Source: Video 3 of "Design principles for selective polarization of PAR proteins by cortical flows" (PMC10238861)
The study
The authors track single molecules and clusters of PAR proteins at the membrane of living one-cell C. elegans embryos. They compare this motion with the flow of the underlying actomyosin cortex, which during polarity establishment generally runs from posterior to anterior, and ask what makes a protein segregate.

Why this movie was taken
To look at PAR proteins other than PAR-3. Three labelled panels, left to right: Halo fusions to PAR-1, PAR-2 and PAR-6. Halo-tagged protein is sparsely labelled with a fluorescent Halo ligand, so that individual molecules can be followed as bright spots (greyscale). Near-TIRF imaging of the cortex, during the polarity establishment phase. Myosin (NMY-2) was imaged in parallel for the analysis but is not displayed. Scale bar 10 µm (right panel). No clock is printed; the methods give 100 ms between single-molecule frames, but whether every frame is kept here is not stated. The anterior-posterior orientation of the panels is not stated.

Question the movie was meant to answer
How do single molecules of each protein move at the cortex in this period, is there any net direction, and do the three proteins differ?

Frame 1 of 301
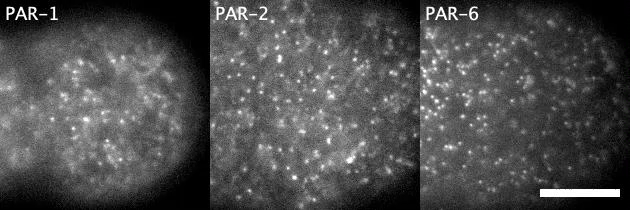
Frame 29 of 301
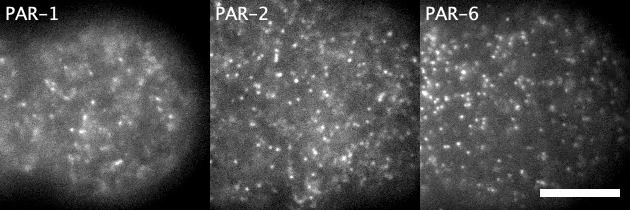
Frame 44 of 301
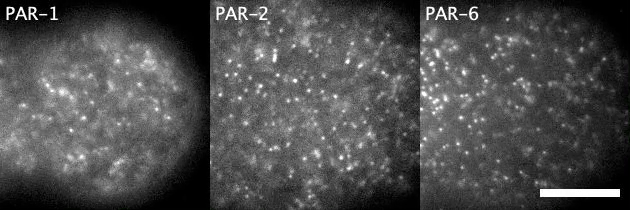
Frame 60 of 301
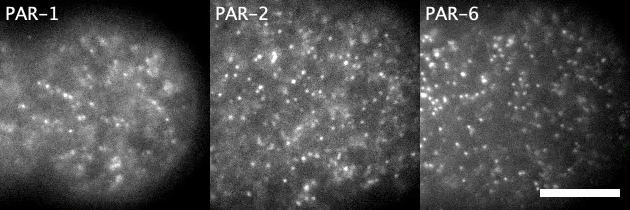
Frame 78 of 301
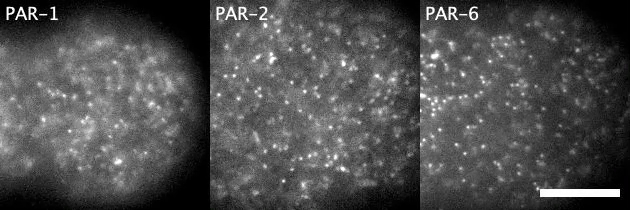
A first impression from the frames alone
PAR-2 keeps converging at a nearly constant rate while its overall drift roughly halves. Seen: long-lived PAR-2 spots near the pole always outrun those farther away. From the interval displacements in the notes, the near-minus-far speed difference is about 0.14 µm/s in frames 1-29, 0.08 in 60-78, 0.09-0.1 in 99-124, and 0.12-0.13 in 170-184 and 216-244, if every 100 ms frame is kept. Mean drift falls from about 0.14 to 0.06 µm/s over the same span. In frames 198-244 a spot nearer the pole still creeps away from it while the bright clusters farther off stand almost still. Inference: the slowdown is mostly a loss of translation, with compression continuing, as if flow from the pole met a cortex ahead that had stalled. A simple pulse scaling the whole flow would reduce both together.

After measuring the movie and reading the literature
PAR-2 flow dips briefly while convergence persists
In the single PAR-2 worm embryo shown, molecules nearer the presumed rear pole drift forward faster than those further ahead, and this difference persists through a temporary roughly 10-second slowdown, but one dip in one embryo cannot show that the squeezing is independent of flow speed.

PAR proteins ride the actomyosin cortex as it flows away from the posterior during polarity establishment. The first reader proposed that in the PAR-2 embryo this flow loses half its speed while squeezing continues, as though flow from the pole met a stalled cortex.

The deciding tests come first. The myosin channel is not in the movie, so a stalled cortex cannot be tested. Over the whole movie, a constant gradient and a gradient proportional to speed fit the tracks equally well, and PIV with non-overlapping patches cannot separate them either. Independence of compression from speed is therefore unproven.

What is seen is real. PAR-2 spots nearer the presumed posterior pole drift away from it faster than those further ahead: the gradient is convergent in 10 of 10 three-second windows, clearly so in 9. In the reader's five intervals the near-minus-far difference is 0.08-0.12 µm/s without trend, and far spots nearly stop during the slow phase.

The time course was misread. Drift stays at 0.11-0.13 µm/s for about 14 s, falls to about 0.07, and returns to 0.125 at the end, after the reader's last interval. This is one temporary dip; link-free PIV agrees. Nor do spots at the very edge always lead: in 3 of 4 dip windows they are slower than their neighbours, on few tracks.

Does compression survive the dip undiminished? If the strip nearest the edge is left out, yes: speed falls to about 70% and the gradient does not, across cutoffs from 130 to 180 pixels. With that strip included the effect is no longer distinguishable. The choice was made after seeing the data. Eighteen persistent tracks also halve their speed without losing the gradient.

Rigid movement of the embryo would mimic the claim, and my edge test was too weak to exclude it. Eggshell beads in the source study did not drift, but those were other embryos.

None of five panels in the other two movies repeats it, though none is PAR-2; in the 4mer PAR-3 embryo speed and gradient fall together, and PAR-6 also covaries.

The source paper pools displacements over time in Fig 5 and assumes a static, position-dependent flow in Fig 6. The nearest paper opened measured compression of about 0.4 per minute in this cell, stable for minutes; here it is 0.37. The gradient is most likely the known polarising-flow gradient. The remainder is a single-embryo hint that a brief slowdown reduces translation more than compression; myosin from the same embryo would settle it.

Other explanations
1) Reader's version: flow ahead stalls, compression set independently of mean speed (about 25%). FIRST, tests that fail or cannot be run: the required NMY-2 field is unavailable; the whole-movie track models do not separate constant gradient from scaled flow (RSS 886.5 vs 885.6); with all tracks, P(gradient ratio <= mean ratio) is 0.03-0.30 over six overlapping window choices. For: excluding x>=165 px, P is 0.000-0.024 in all six. A cutoff scan gives P<0.05 for the 8 cutoffs from 130 to 180 px, but 0.09-0.28 for the 4 from 185 px to no cutoff, so it depends on leaving out the strip nearest the edge. Scaled-flow null p=0.0155, and 18 persistent tracks halve in speed without gradient loss. Windows and cutoff were post hoc.

2) One flow scaled up and down (about 40%, not excluded). Overlapping-patch PIV favoured scaling (chi2 14.8 vs 27.5, intercept 0.0006±0.0016), but with non-overlapping patches that preference vanishes (4.7 vs 5.9; without the edge column 4.2 vs 4.8). Slow/fast mean and gradient ratios there are 0.60 and 0.81, or 0.65 and 0.99 without the edge. PIV therefore cannot decide.

3) Rigid embryo or stage movement (about 10%): would change the mean and leave the gradient, mimicking the claim. Edge test inconclusive: noise about ±2 px, expected shift about 3 px, positive control barely separated. Eggshell beads in the source study do not drift (Fig 1H-I), but in other embryos and this tests stage more than embryo motion.

4) Edge optics or selection (about 10% as full account): foreshortening near the pole would weaken the gradient, not create it. My tracks favour slow spots (D 0.008 vs about 0.1 µm2/s in the paper); link-free PIV gives the same gradient sign.

5) Splice: rejected. Bleaching does not move spots.

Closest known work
PMC5117871 (opened in passages), nearest: PIV of cortical flow in this zygote with kymographs of velocity and compression rate; compression peaks about 0.4 per min, stable for minutes. Same: size and persistence of the gradient. Differs: embryo-averaged actomyosin, minutes, no PAR-2 molecules. Left as new: only how the gradient behaves through a roughly 10 s dip, in one embryo, unresolved. PMC5354522 (opened in passages): RhoA-paced pulsatile myosin foci with convergent/divergent flow; no PAR-2, no gradient-versus-speed test seen. PMC10238861 (source, opened): PAR-2 advected by NMY-2 flow. PMC13630317, PMC6226289, PMC5563072, PMC7043108: openings only. Older paywalled work on zygote flow was not reachable.

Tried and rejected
Splice at frame 201. One-way slowdown: speed recovers. Edge-based drift test: positive control did not separate, inconclusive. Whole-movie model choice: no preference. PIV as arbiter: my first reading that it favours scaling was withdrawn after non-overlapping patches showed no preference. Generality: not seen in 5 other-movie panels or PAR-1/PAR-6. Build-up from compression: no clear accumulation in binned brightness, general dimming.

